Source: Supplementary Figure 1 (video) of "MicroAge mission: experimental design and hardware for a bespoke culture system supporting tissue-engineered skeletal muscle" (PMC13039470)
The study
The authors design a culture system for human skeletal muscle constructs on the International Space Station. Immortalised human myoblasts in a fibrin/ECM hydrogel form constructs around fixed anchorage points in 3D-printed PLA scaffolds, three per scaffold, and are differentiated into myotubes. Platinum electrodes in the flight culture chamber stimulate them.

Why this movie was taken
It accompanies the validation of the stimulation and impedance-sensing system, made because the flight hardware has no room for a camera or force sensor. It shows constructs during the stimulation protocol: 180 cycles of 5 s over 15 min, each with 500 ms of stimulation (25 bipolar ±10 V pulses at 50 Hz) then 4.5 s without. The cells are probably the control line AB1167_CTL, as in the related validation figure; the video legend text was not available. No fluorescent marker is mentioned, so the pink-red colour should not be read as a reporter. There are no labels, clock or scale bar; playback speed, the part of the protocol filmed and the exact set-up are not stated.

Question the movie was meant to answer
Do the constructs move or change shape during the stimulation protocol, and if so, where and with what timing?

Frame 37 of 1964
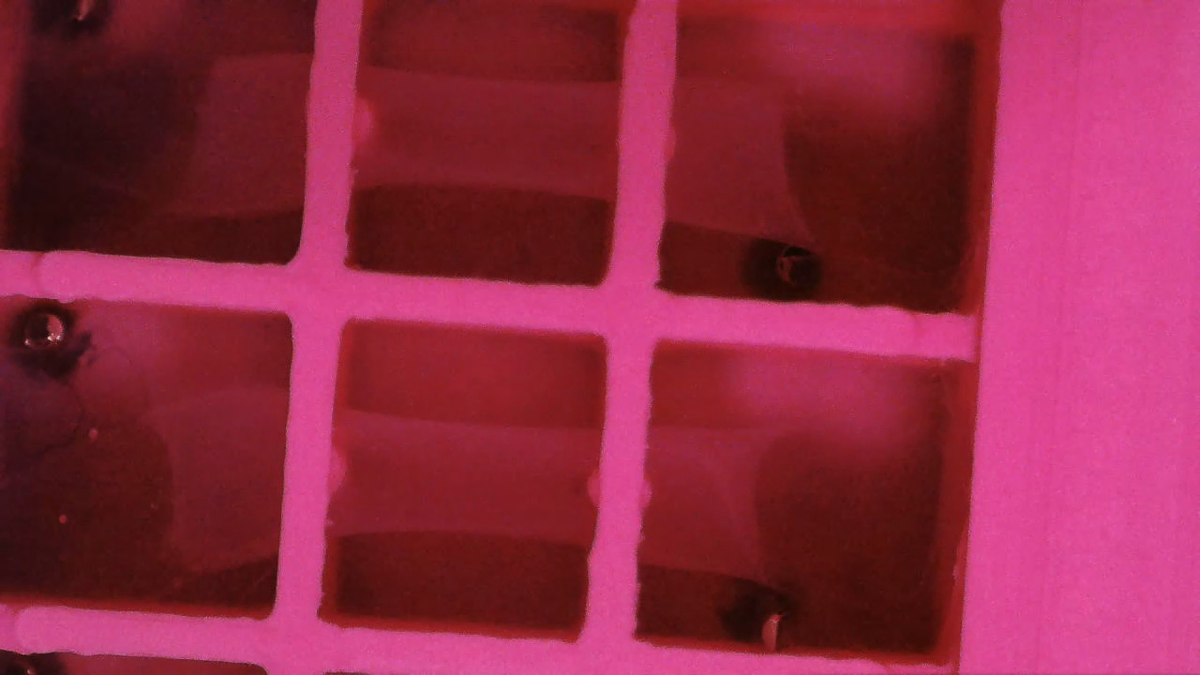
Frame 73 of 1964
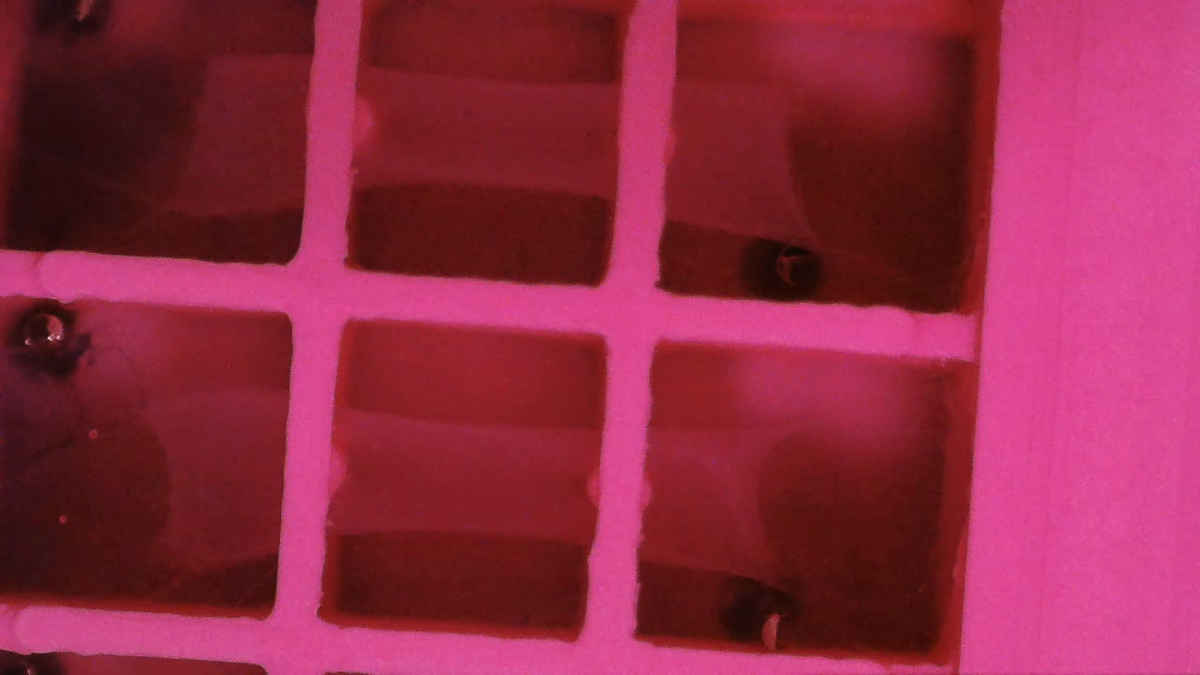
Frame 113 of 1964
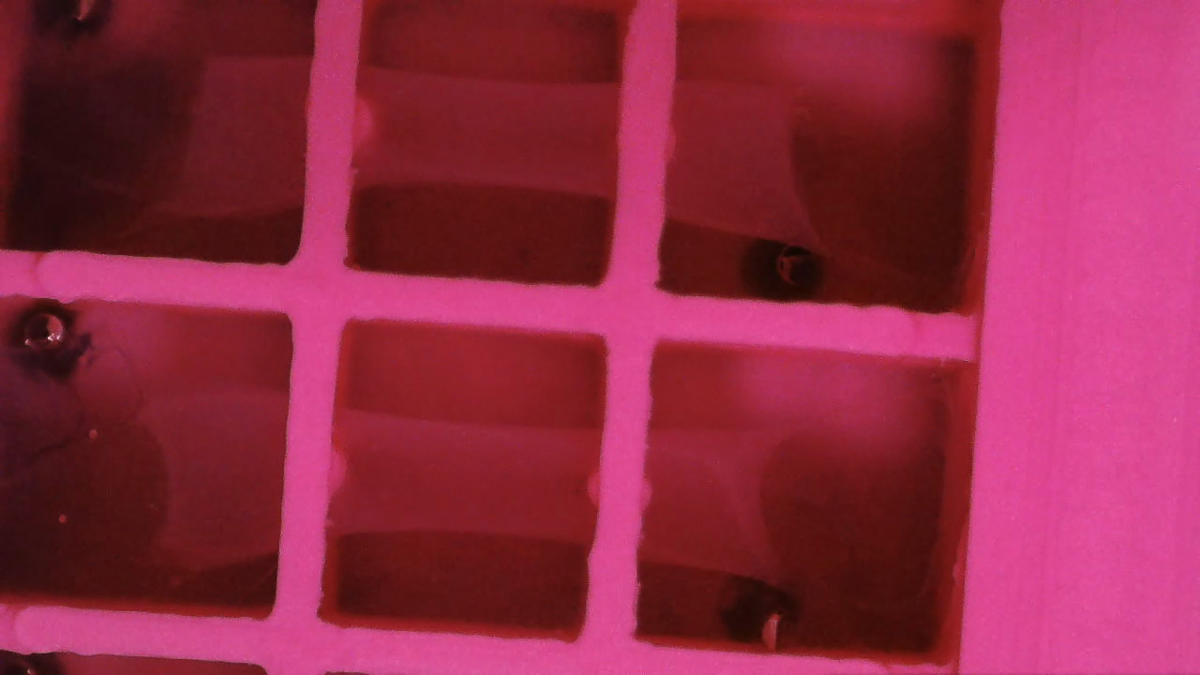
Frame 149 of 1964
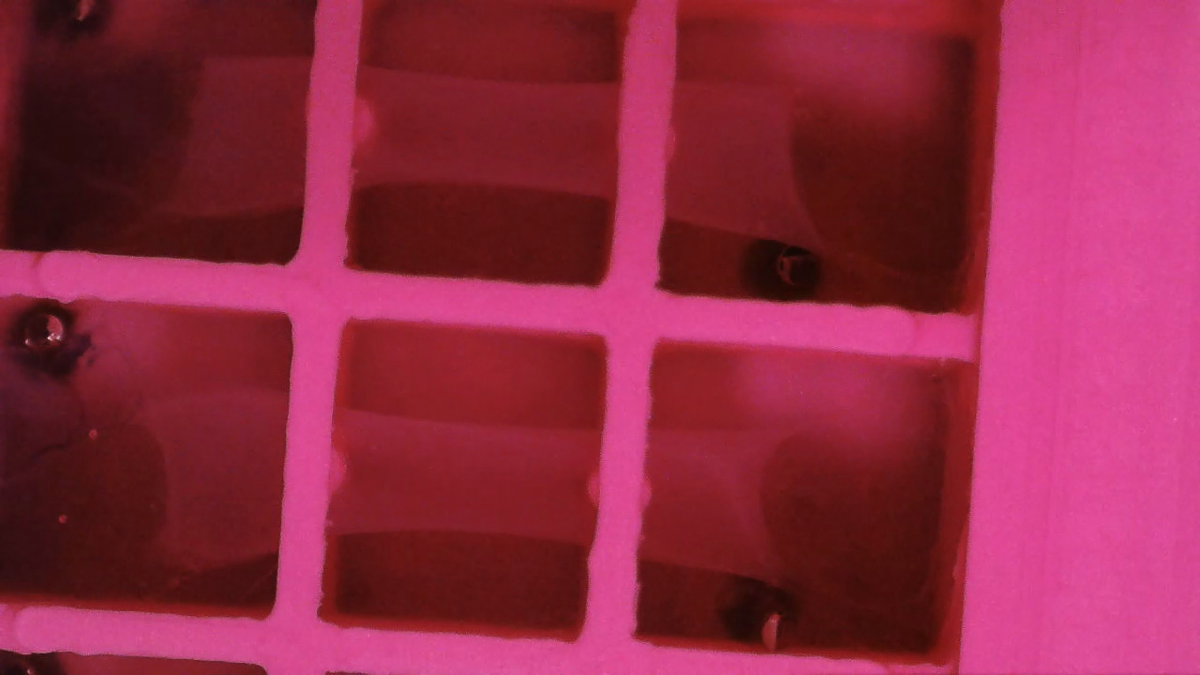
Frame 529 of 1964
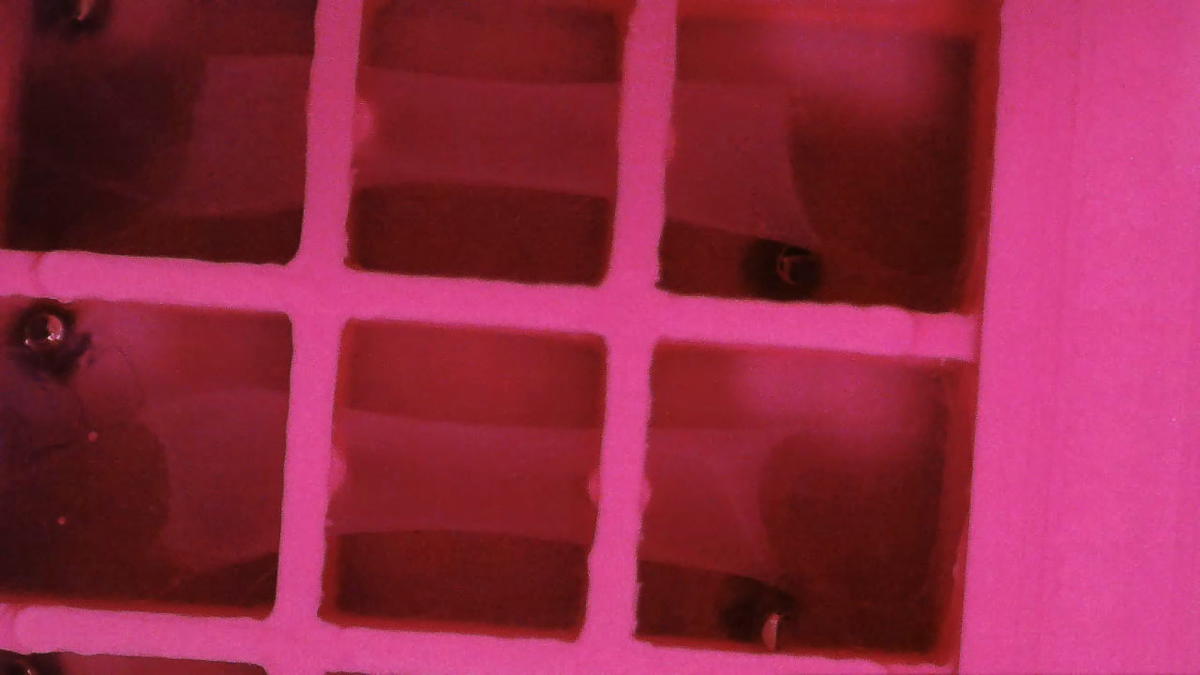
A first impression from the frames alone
Resting length creeps inward while contracted length stays fixed, so the stroke falls by a third. Over 13 pulls the resting length shortens by about 1% in both constructs, fastest in the first cycles, while the fully contracted length stays the same to about 0.2%. The stroke therefore falls from about 2.7% to 1.8% (upper) and from 2.5% to 1.7% (lower). Fatigue alone should move the contracted end, not the resting end, so the loss lies in incomplete re-lengthening. Incomplete viscoelastic recoil, residual calcium or rising baseline tension could each cause it. Stroke or impedance amplitude alone would misreport it as weakening. A contracted length set by a stiff, compressed gel rather than by the cells could also explain the fixed inner position and hide a real loss of force.

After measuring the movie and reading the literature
Lab-grown muscle fails to stretch back fully
During 13 electrically triggered pulls in one film, both lab-grown human muscle strips spring back less and less far, so their visible movement shrinks by about 30%, while the fully pulled-in position stays fixed in one strip and shifts only slightly in the other.

The cause cannot be tested from this movie: there is no force trace, acellular gel, inhibitor, unstimulated control or recovery period. What follows is a confirmed movement and an inferred mechanism, in two constructs on one scaffold.

The muscle strips have compacted round rigid posts, and their visible free ends are tails beyond those posts. The ends therefore report tail retraction, not shortening of a free muscle.

Over 13 pulls, stroke falls by about 30% in 2 of 2 constructs: 15.7 to 11.0 px and 13.9 to 10.0 px. Most of the loss lies on the resting side. Resting ends creep inward by 6.4 and 4.1 px; the contracted position changes by 1.7 and 0.1 px. Resting creep exceeds contracted creep in 16 of 16 splits by end, rows and colour. A strictly fixed contracted length holds in only 1 of 2 constructs, and there it partly reflects opposite small drifts of the two ends. The scaffold moves 0.1-0.2 px, and an injected shift is recovered accurately, so camera and tracker errors are unlikely.

During the rests the ends are moving outward: 26 of 26 slopes by sign, 16 of 26 clear of zero. Inward shift therefore probably accrues with the pulls rather than between them. It is not perfectly steady: 10 of 13 and 12 of 13 steps are inward, and the last rest level is not further in.

Slow relaxation, the explanation for baseline rise in rat soleus (PMC3143175), fits poorly: relaxation is not slower in either construct. It is faster to a fixed position only in the lower one (1.06 to 0.89 s; upper 1.11 to 1.08 s, no trend). Residual gel or cell tension fits better. But simple recoverable creep does not fit well either, since late outward movement declines while the offset grows, apart from the last upper rest.

The first reader goes too far in excluding weakening. If displacement adds, an inward base with an unchanged peak means a smaller active increment, and the pulse narrows. Fatigue may be hidden; I put it at about one in three as a substantial contributor.

The source paper cites the video only as showing contraction; Fig. 8 has no cycle axis. Whether its impedance 'rest' drifts with the resting position is untested. Changed baseline tension after repeated shortening is known in native muscle (PMC13264669), and rapid matrix remodelling in engineered muscle (PMC6389954). This is a new case of a known kind, useful mainly as a caution for stroke-based assays.

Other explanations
1) Fatigue plus a baseline shift. For: contraction pulse narrows (half-height width 1.40 -> 1.10 s upper, 1.29 -> 0.96 s lower, first v last three). Against: needs near-exact balance at the lower peak. ~0.35 as a substantial contributor; not testable without force.
2) Slowed relaxation / slow Ca removal. Against: none of the ends slows. Measured to a moving half-level, relaxation quickens in both constructs (rho -0.58, p 0.04; rho -0.90), but to a FIXED position only in the lower (1.06 -> 0.89 s, rho -0.74, p 0.004); the upper is unchanged (1.11 -> 1.08 s, p 0.76). So 'not slower' is 2 of 2, 'faster' 1 of 2. ~0.08; a small sustained Ca rise is not excluded.
3) Time-only compaction, cooling, evaporation. Against: outward motion in rests. No unstimulated control. ~0.07.
4) Camera, focus, tracker bias: ~0.02, except the upper-left contracted drift, which may be optical.
5) Stop or stiffened gel at full contraction: tails overhang the anchors by ~100 px and move 6-9 px per end, no visible contact; stiffened gel untested. ~0.1.
6) Earlier unfilmed stimulation: upper ends were moving outward before pull 1 (-1.8+-0.5 px/s, six frames); lower inconclusive (-1.3+-1.5). The true starting length is unknown.
(Not exclusive, so they need not sum to 1.)

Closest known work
Nearest opened: PMC13264669, mouse diaphragm strips, repeated afterload contractions; baseline tension, stiffness and energy loss rise, tension still raised at 60 min. Same: repeated shortening shifts the passive state. Differs: native muscle, force measured, baseline first dips, large power loss.
PMC3143175 (opened): rat soleus; reduced shortening and transient baseline-tension rise explained by slowed relaxation. Differs: here relaxation is not slowed, and only displacement is seen.
PMC6389954 (opened): engineered muscle; 3-20 min of stimulation remodels the matrix and its stiffness. Differs: force gain, no resting-position track.
PMC11464147 (opened): Biowire human muscle, ~50% force loss in a 10 min tetanic protocol; passages read give no baseline position.
PMC4337710: title/abstract only; human myobundles.
Left as new: early resting-position creep in anchored human constructs, in one movie.

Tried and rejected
Lucas-Kanade saturates for ~10 px moves; kept only for scaffold drift and small motions. A memory failure was rerun as a check. Erf fit noisy at the upper-left edge. Mid-segment x-texture motion (-0.36+-0.15, +0.40+-0.10 px) too weak to map strain; the core seems to widen slightly on contraction. Late-rest slopes of a check lacked errors and were replaced by a check.
Withdrawn after a check: that relaxation quickens in both constructs (fixed-level test fails in the upper), and that every rest level lies further in than the last. Detrended rest-peak correlation (0.23 upper, 0.47 lower, 13 points) is too weak to choose between additive displacement and a fixed end-point.
Eight literature searches found no direct match; a check did not find the group's Tollitt paper.

